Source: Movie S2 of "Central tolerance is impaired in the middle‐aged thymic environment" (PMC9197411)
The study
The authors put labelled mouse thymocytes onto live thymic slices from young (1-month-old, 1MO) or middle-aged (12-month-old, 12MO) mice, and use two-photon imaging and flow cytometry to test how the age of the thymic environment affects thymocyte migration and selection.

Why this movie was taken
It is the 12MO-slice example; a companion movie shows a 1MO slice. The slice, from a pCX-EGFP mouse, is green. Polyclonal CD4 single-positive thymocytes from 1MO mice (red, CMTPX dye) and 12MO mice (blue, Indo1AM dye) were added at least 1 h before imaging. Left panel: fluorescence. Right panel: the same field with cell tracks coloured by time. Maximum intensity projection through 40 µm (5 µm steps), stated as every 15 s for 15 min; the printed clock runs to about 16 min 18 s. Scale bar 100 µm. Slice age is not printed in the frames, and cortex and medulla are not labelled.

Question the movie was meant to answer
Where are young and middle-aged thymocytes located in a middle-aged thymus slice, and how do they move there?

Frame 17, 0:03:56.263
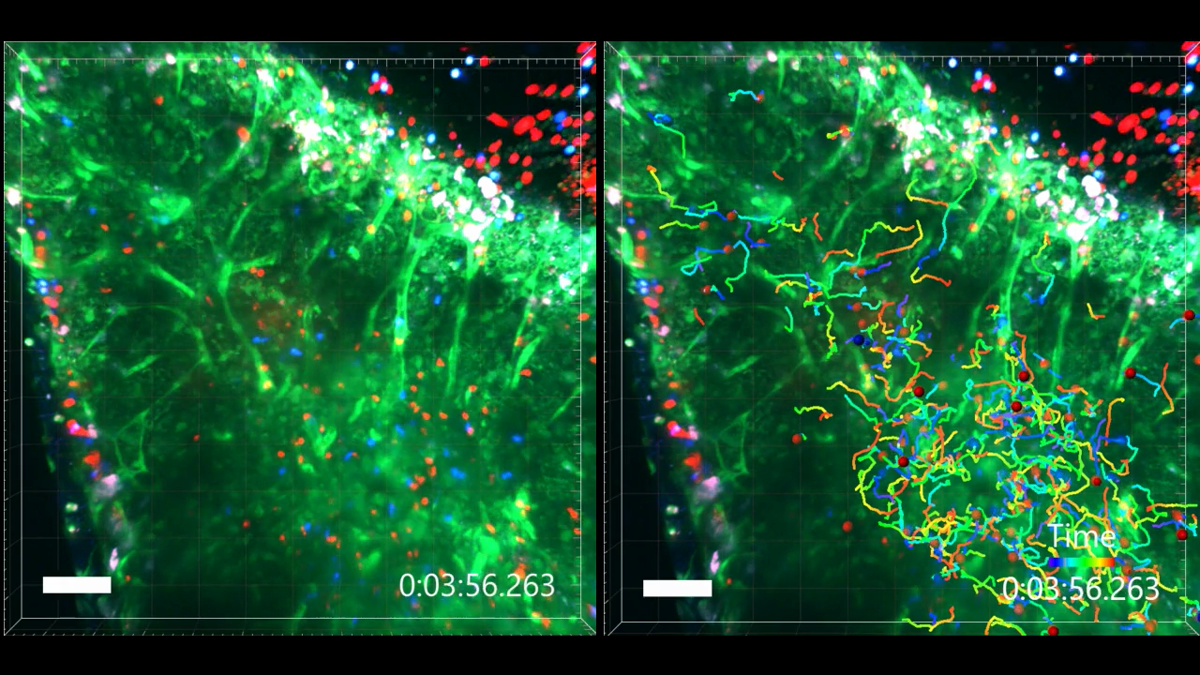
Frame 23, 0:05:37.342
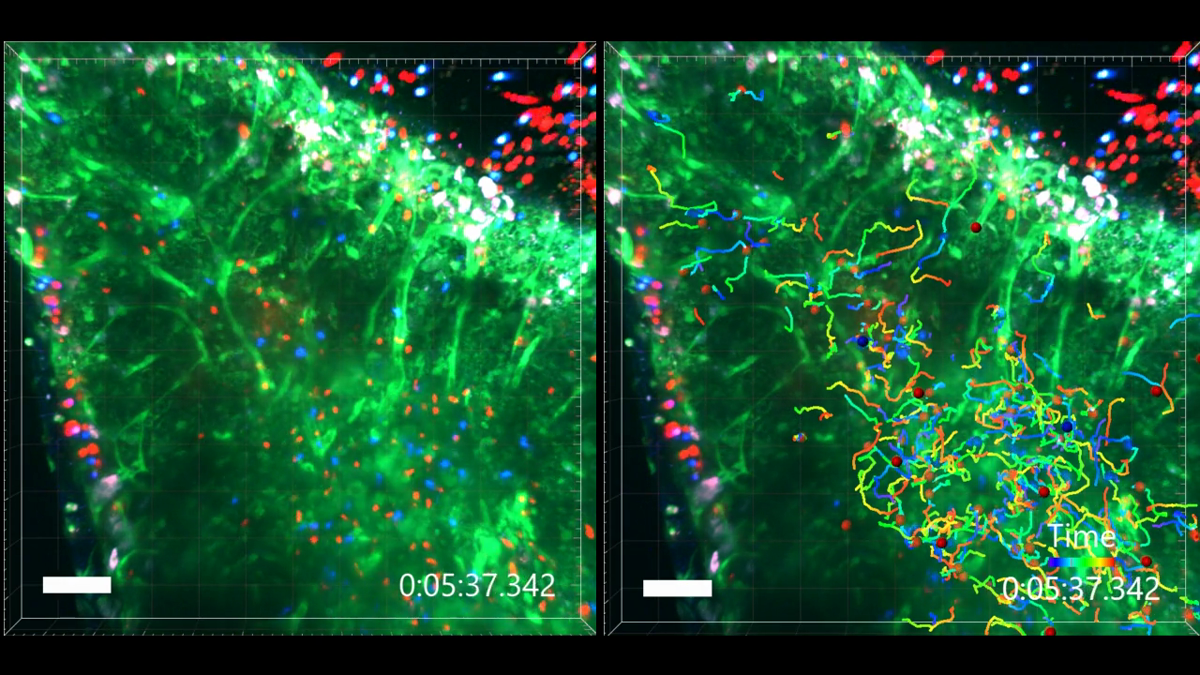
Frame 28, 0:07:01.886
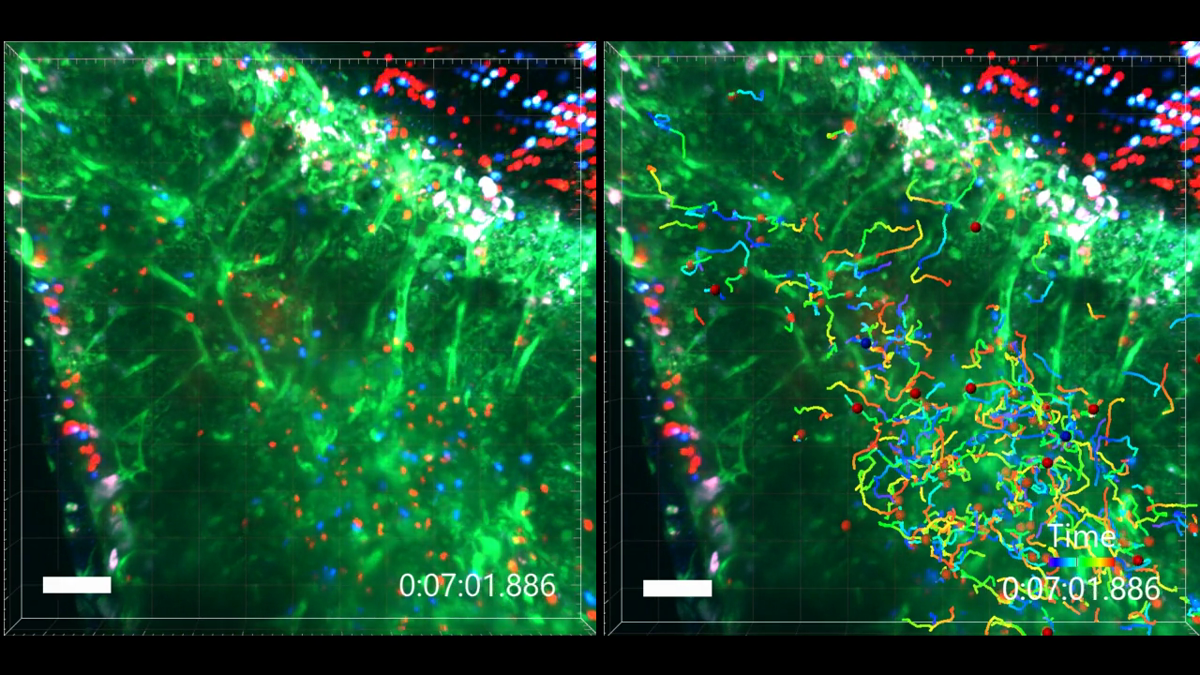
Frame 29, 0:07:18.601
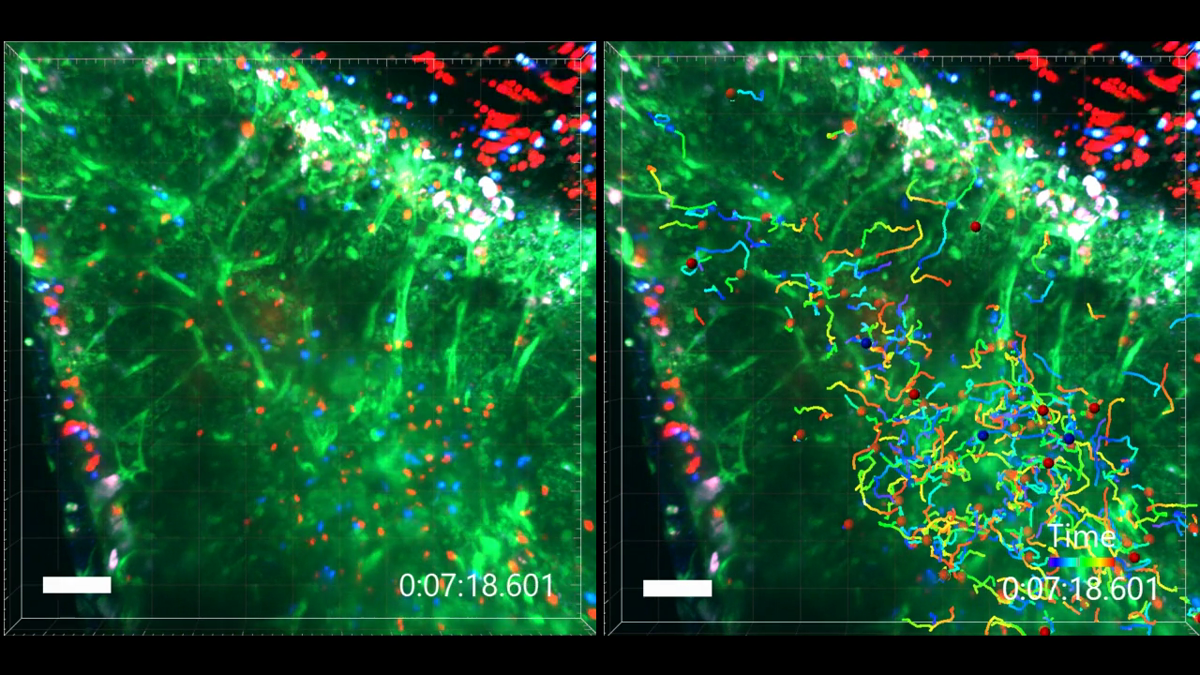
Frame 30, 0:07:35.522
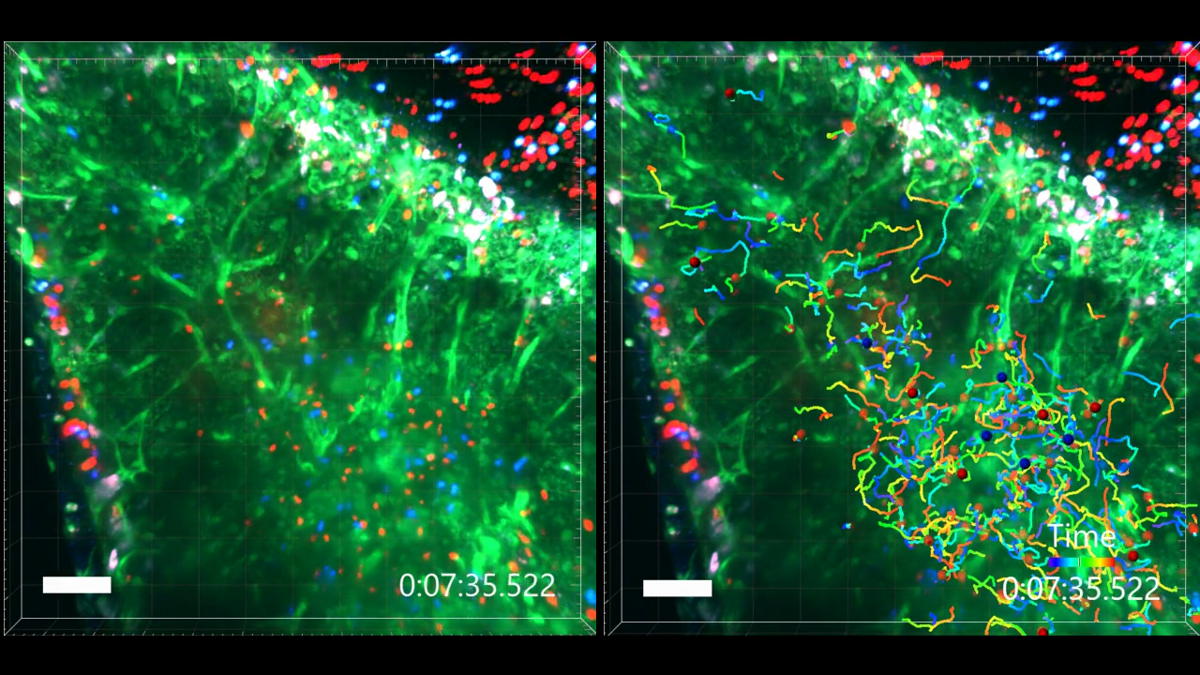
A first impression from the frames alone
Several Indo1AM-labelled middle-aged cells head outward toward the capsule and stop beneath it. Frames show one long outward run that ends just inside the capsule, a second Indo1AM-labelled cell moving outward, and another climbing between EGFP strands and then lingering beneath the margin late on. Tracked CMTPX-labelled cells in this cortex move more sideways or hold. Known: recirculating mature T cells, including regulatory T cells, form a larger share of thymic CD4 cells with age. Inference: a 12MO CD4 preparation may contain recirculating or egress-competent cells that ignore inward cues and follow vessels. Numbers are tiny and donor is confounded with dye.

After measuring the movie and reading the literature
Old and young cells both wander outward
In one middle-aged mouse thymus slice, 3 of 6 checked old-donor T cells moved toward the upper tissue edge, but 2 of 8 young-donor cells did too, so the movie shows individual wandering and does not show that old cells head outward.

The tests that the idea needs most (replicate 12MO slices, dye swap, a marker of recirculation) cannot be run on this movie. Those that can be run do not support a donor difference.

The first reader saw middle-aged (blue) CD4 thymocytes head for the capsule while young (red) cells moved sideways or held. Three blue cells do move outward. A travels 110 µm by frame 29, goes on to about frame 36, then dims and slips back. B climbs 76 µm between strands and lingers late. C moves 41 µm, mostly after frame 30. Tissue drift is negligible. A and B halt some 130-150 µm inside the estimated tissue edge, at the inner face of a bright band; C may enter it. 'Stop beneath the capsule' is therefore loose, and the reason for slowing is unseen.

My first group test, on automatic tracks, favoured the reader: p=0.02 toward the upper-right capsule. Checking each track showed that many were static specks or swaps. The 6 blue and 8 red cells that remain give 3 of 6 and 2 of 8 outward toward that capsule (p=0.10), and 3 of 6 and 4 of 8 toward the nearest edge (p=0.52). One red cell runs 97 µm outward. Six of the 8 red cells do move inward relative to the upper capsule, so the impression had a basis, but the result depends on which edge is called outward. Power is low, and a modest bias is not excluded.

On the 1MO slice none of nine blue cortical tracks moves outward by more than 15 µm. This gives no repeat, though it does not test old cells in old tissue.

Recirculation is possible in principle: CD73+ cells form a growing share of Tregs with age. But Tregs are about 2% of CD4SP, the imaged cells were depleted with anti-CD25, and CCR7+ frequency is about 80% at both ages. In the paper's pooled slices, thymocyte age changes neither speed nor straightness, and old-donor cells are sparser in the 12MO cortex. Direction is not plotted.

The nearest paper opened describes thymocytes on slices as motile and randomly changing direction, and a related study finds early CD4SP in cortex as well as medulla. The best reading is ordinary wandering by a few persistent cells. What remains new is a description of three cells in one slice; an age-linked outward behaviour stays possible at about 5%.

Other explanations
1. Recirculating or egress-competent 12MO cells following vessels: about 6%. FOR: recirculating CD73+ cells are a rising share of Tregs with age; recirculating Treg-lineage cells can be CCR7-negative. AGAINST: Tregs are only about 2% of CD4SP and the imaged CD4SP were depleted with anti-CD25; CCR7+ frequency in CD4SP is about 80% at both ages. No marker in the movie; CD25-negative recirculating cells are untested.
2. Weak donor difference in radial movement in an old slice, cause unknown: about 8%. FOR: 3 of 6 against 2 of 8, and inward red mean. AGAINST: p=0.10 and 0.52 after curation; rests on A, B and C.
3. Dye effect: about 4%; donor and dye are the same variable here, though dyes were swapped in other experiments.
4. Geometry or projection: about 7%. Two capsule sides face this field, so 'outward' changes with the edge chosen (red 54: -64 µm or +103 µm); depth is lost.
5. Tissue drift: excluded.

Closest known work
Nearest opened: PMC6277225 (by keyword), which says thymocytes overlaid on thymic slices are highly motile and randomly change direction; CD4SP were measured in medulla, no ageing and no radial direction. PMC10325719 (opened by keyword): same kind of pCX-EGFP slice imaging; CCR7 drives medullary accumulation of mature CD4SP, with early CD4SP only about twofold enriched there, so cortical CD4SP are expected; speed and straightness, no ageing. PMC9197411 (source, opened by keyword): same slices, no direction. PMC4751304 (opened by keyword): recirculating CCR6+CCR7- Rag2pGFP-negative Treg-lineage cells in young mice; no migration imaging. PMC6279407, PMC8281811 and PMC4528182 seen in search results only. What is left as new: only the description of 3 outward-moving 12MO-donor cells in one 12MO slice.

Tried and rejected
Loose linking (14 px) made jumps and was replaced. The automatic group test (p=0.02) was not kept: overlays showed that blue 37, 81, 267 and 337 and red 128, 145, 148, 150, 227, 405, 577, 639 and 786 were static, bleed-through or mixed, red 35 a large slow body, red 137, 315 and 515 mostly a speck or a swap, and blue 20 swapped onto cell A after about frame 33. I chose the curated set after seeing the tracks, which is a limit. A random-rotation null on uncurated tracks gave blue p=0.048 and red p=0.060, which counts mildly against my reading. Tests that could not be run: dye swap, replicate 12MO slices, depth-resolved tracking, Rag2-GFP/CD73 marking, CCR7 or S1PR1 blockade. Crowded band and medulla were excluded. Searches for the 2009 Immunity slice paper and human-slice chemokine paper did not return them.

